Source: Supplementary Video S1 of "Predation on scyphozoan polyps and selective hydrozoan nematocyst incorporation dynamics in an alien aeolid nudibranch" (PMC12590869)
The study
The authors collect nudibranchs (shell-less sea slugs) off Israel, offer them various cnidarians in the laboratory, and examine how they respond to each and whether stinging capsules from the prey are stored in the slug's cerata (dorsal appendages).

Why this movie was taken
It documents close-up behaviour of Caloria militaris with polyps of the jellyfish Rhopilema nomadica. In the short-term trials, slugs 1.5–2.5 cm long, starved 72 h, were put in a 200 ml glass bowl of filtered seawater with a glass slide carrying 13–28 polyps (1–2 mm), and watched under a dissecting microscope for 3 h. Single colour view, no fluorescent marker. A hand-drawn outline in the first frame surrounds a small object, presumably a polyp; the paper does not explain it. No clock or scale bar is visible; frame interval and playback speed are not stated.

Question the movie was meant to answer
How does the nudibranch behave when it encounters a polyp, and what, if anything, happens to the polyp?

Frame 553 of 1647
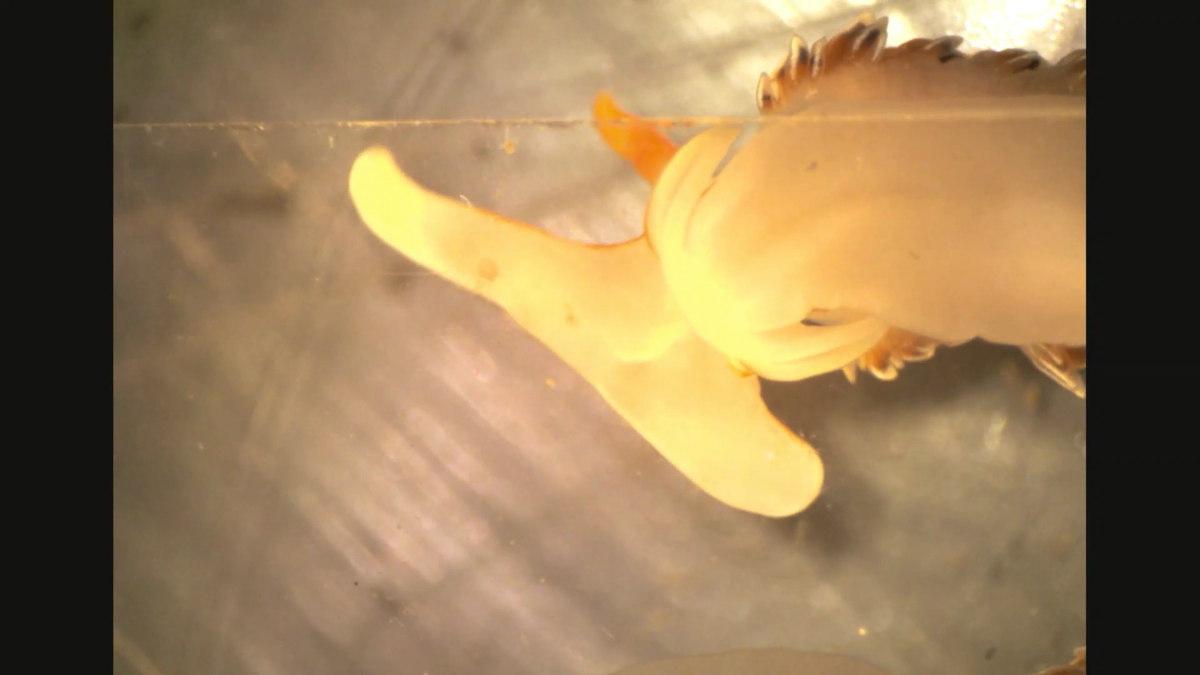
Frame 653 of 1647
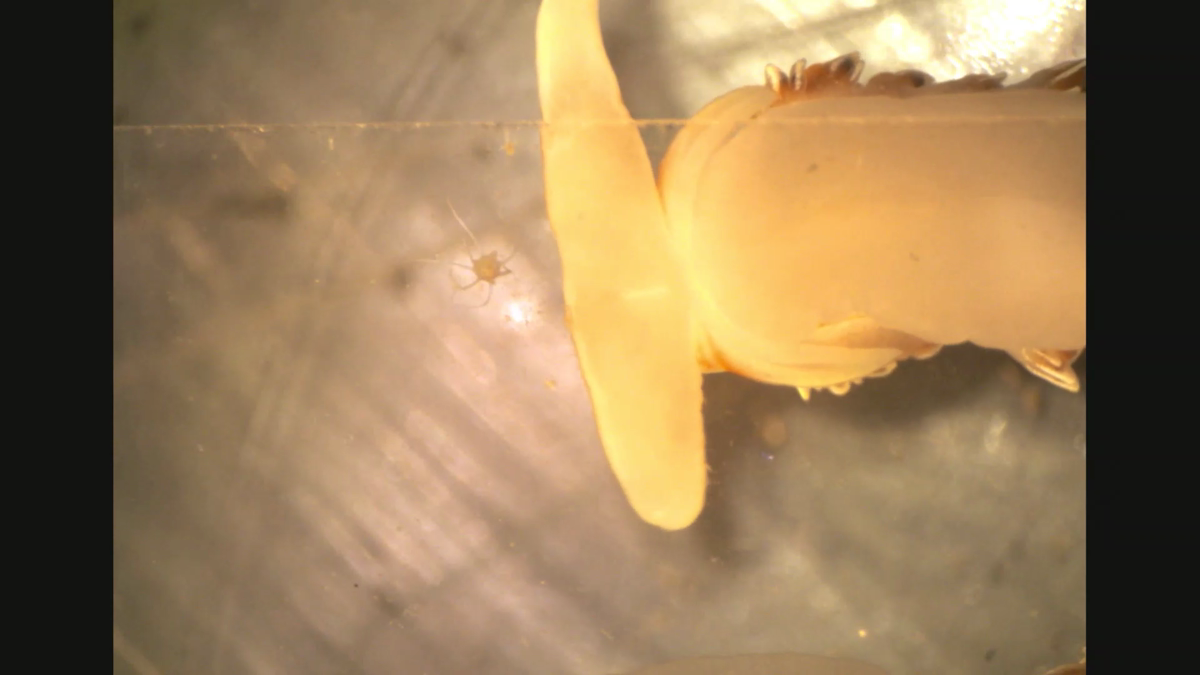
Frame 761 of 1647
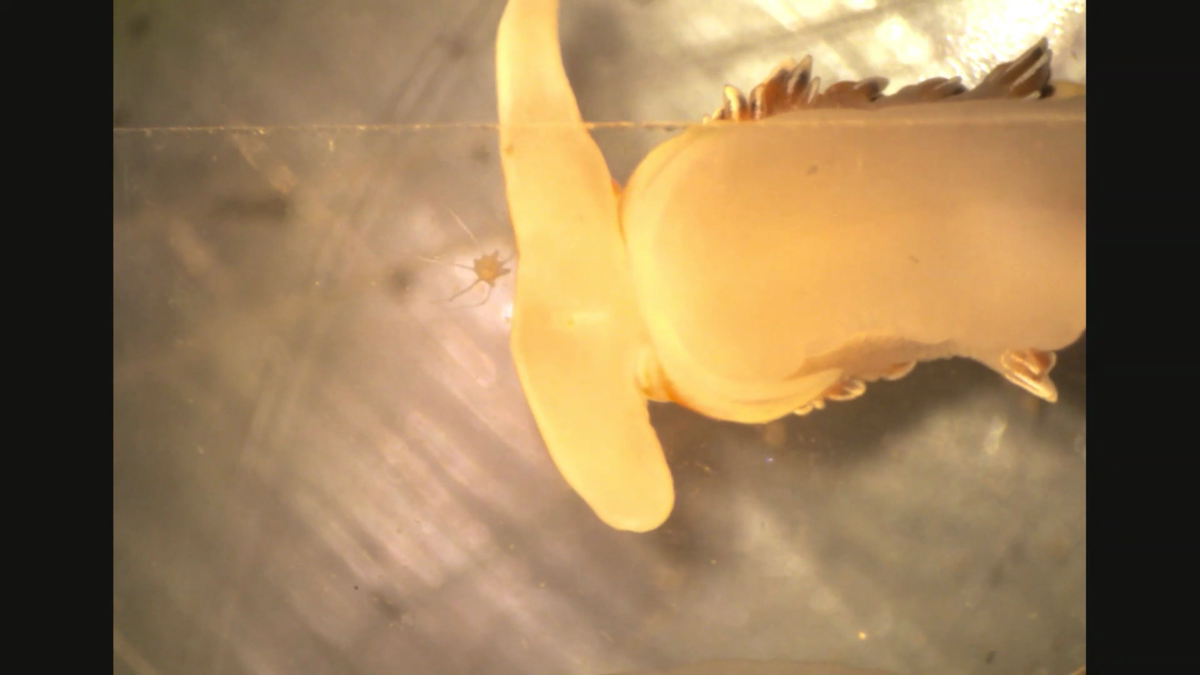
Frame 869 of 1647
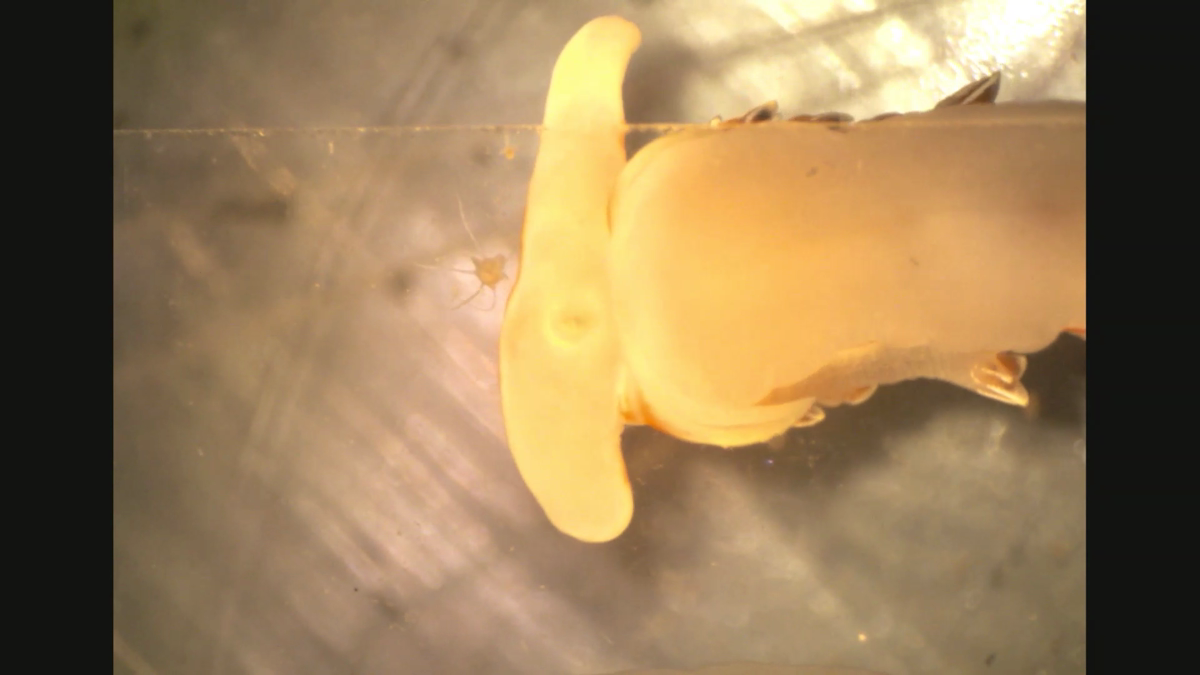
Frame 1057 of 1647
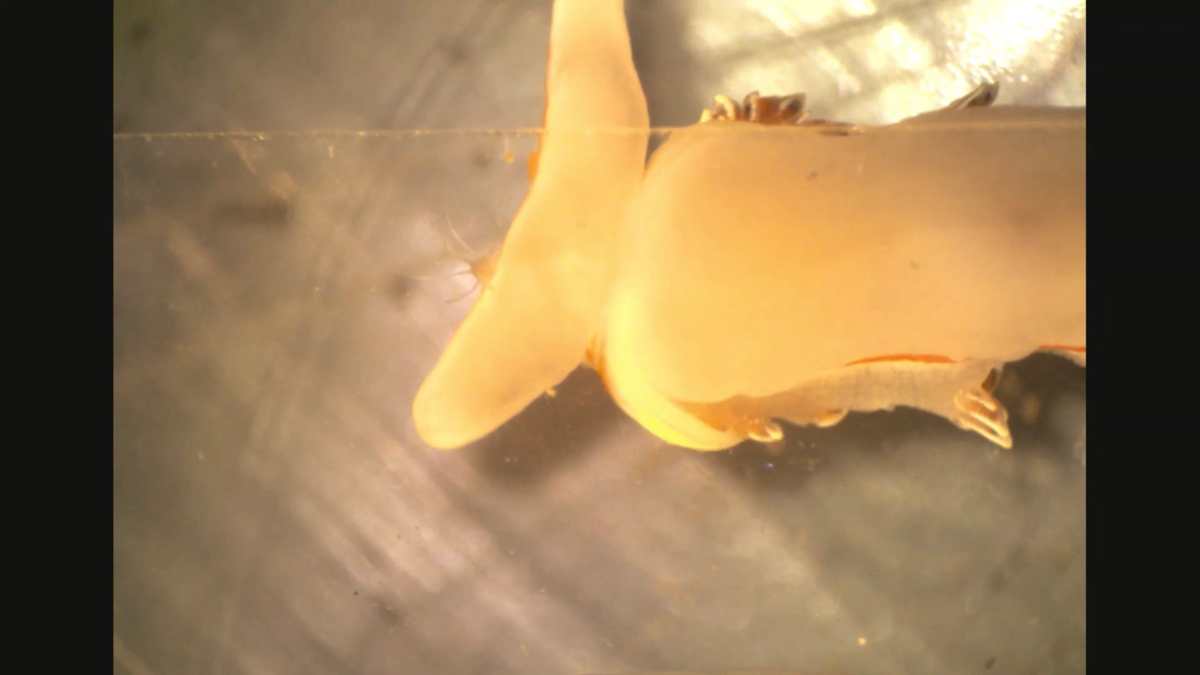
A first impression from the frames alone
The first mouth opening was centred on a small attached granule, not aimed at the polyp. Seen: a small granule keeps its place on the glass from the first frame, apart from the slow drift of the whole background. From about 705 to 799 it shows against the head right beside the mouth slit. At 846-893 the raised mouth ring is centred on it, while the polyp lies uncovered at the head's margin. By 940 the mouth has moved off with its pore still dark, so the pore is a real mouth feature and not just the granule showing through. My notes read this opening as an incomplete feeding movement short of the polyp. Its position fits mouthing of a separate object better. Established: scyphozoan polyps, including Rhopilema, can leave resting cysts (podocysts) near themselves. Inference: the slug may have tested a podocyst, prey fragment or debris particle and rejected it. The opening would then be set off by contact at the lips, as at the polyp later.

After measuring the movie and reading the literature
Sea slug's bite emptied a speck beside polyp
In one filmed event, before attacking the marked jellyfish polyp, a sea slug centred its mouth on a small orange speck stuck to the glass and opened over it; when the speck next came into clear view its orange core was gone and a paler husk remained, but the movie cannot show whether the core was swallowed or whether the speck was a resting cyst, a small polyp or a scrap of food.

One Caloria militaris, seen from below, approaches a polyp on a glass slide. The first reader noticed that its first mouth opening lay over a small granule, not the polyp, and guessed that the slug tested and rejected it. The first part holds; the second is probably wrong. All of this is one event in one animal, and no replicate or bead control exists in the files.

Frames were registered to bare glass (residual under 0.1 px). The granule is fixed about four polyp widths from the polyp. From frame 691 to 799 the closed mouth slit moves from 45 px to 1 px from the granule's core and stays near until the lips part at about 829-835. The pore is then more than 80 px from the polyp. The ring lies over the granule to about 916, the pore itself 5-11 px off-centre, then moves away and shuts by about 970.

What the first reader missed is the outcome. The orange core shows in every clear frame before the bite, and through the head to about 850. When the granule is next uncovered, from about 1081, the core is gone and a paler frilled husk remains. Core orange contrast falls from 0.082 (never below 0.062, 125 frames) to 0.008 (never above 0.012, 51 frames), while a neighbouring orange granule stays at 0.060-0.062. The simplest reading is that the mouth took the core.

Evidence that limits this: about half the granule's total orange signal remains, its brightness contrast hardly changes, the shaded views are imperfectly matched, and a tentacle also swept the spot before it was seen again, though an earlier sweep removed nothing. Swallowing is inferred, not seen. The only other opening found, at about 1486-1612, lay on the polyp; 16 of 16 sampled frames elsewhere show no open pore. The other two movies cannot test the event.

The paper does not mention it. It says the slugs eat the polyp goblet and leave the stalk, and that podocysts, the jellyfish's resting cysts, were left untouched. If the granule were a podocyst, this would be one counter-example, but a small or previously bitten polyp, or a scrap of the Artemia fed to the cultures, fits at least as well, and published podocysts are generally smooth and circular. I put podocyst at about one in eight. The deciding test is to identify attached granules at higher magnification before offering the slide, film from below, and score which lose their contents, including Artemia scraps and inert beads.

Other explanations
1. Aborted strike at the polyp. Against: pore 81-103 px from the polyp during the opening, slit converges on the granule beforehand. 0.07.
2. Tested and rejected; the core was knocked out later by the tentacle, or bitten loose and spat out. For: the tentacle swept the spot inside the window of loss; swallowing is not seen. Against: an earlier sweep did nothing. 0.2.
3. Illumination, focus or drift artefact. For: control index differs between the two shade views. Against: in clear light the control and other fixed spots are unchanged, registration is sub-pixel, and the granule distributions do not overlap. 0.03.
4. Spontaneous opening that happened to lie over the granule. Against: no open pore in 16 of 16 sampled frames elsewhere; 2 of 2 openings found lie on objects. With n = 2 this is weak. 0.07.
5. A living small polyp that contracted or changed posture and so lost its coloured look. For: the marked polyp itself changed posture and colour pattern, and half the orange remains. Against: no movement of the granule before the bite even after tentacle contact. 0.07.

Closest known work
PMC12590869 (opened; source, nearest): same movie; reports the polyp goblet eaten and stalk left, and podocysts untouched. Left as new: one bout in which the mouth went to a separate attached granule first and the granule lost its orange core. If the granule is a small polyp or stump, this is the paper's own known feeding on an unmarked target.
PMC7261476 (opened): scyphozoan podocysts on shells 0.15-0.61 mm, generally circular, smooth-edged, with a central hole when apparently empty; says podocysts help survive nudibranch predation. Differs: no slug observed, and the flask shape with frayed apex here is not the typical outline.
PMC4482707 (opened): jellyfish life-history model with a nudibranch mortality term on polyps; no podocyst feeding in the passages read.
Takao 2014, Feng 2017, Cargo & Schultz 1967: not opened, not in the open collection; known only from the source's citations and table.
Seven searches gave no report of an aeolid opening a podocyst; they cover titles and abstracts of open papers only.

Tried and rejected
Absence of the core under the head (925-1050) as proof of removal: rejected, the control granule is also invisible there at 760-845. The shade comparison as strict proof: downgraded, the control index shifts between the two views. Automatic slit detector after the lips open and pore detector before about 829: unreliable, not used. Bite rhythm: too noisy for a period. Whether the marked polyp was eaten: nothing polyp-like shows after 1609 but the head still covers the site, left open. Durations only in frames, playback speed unknown.

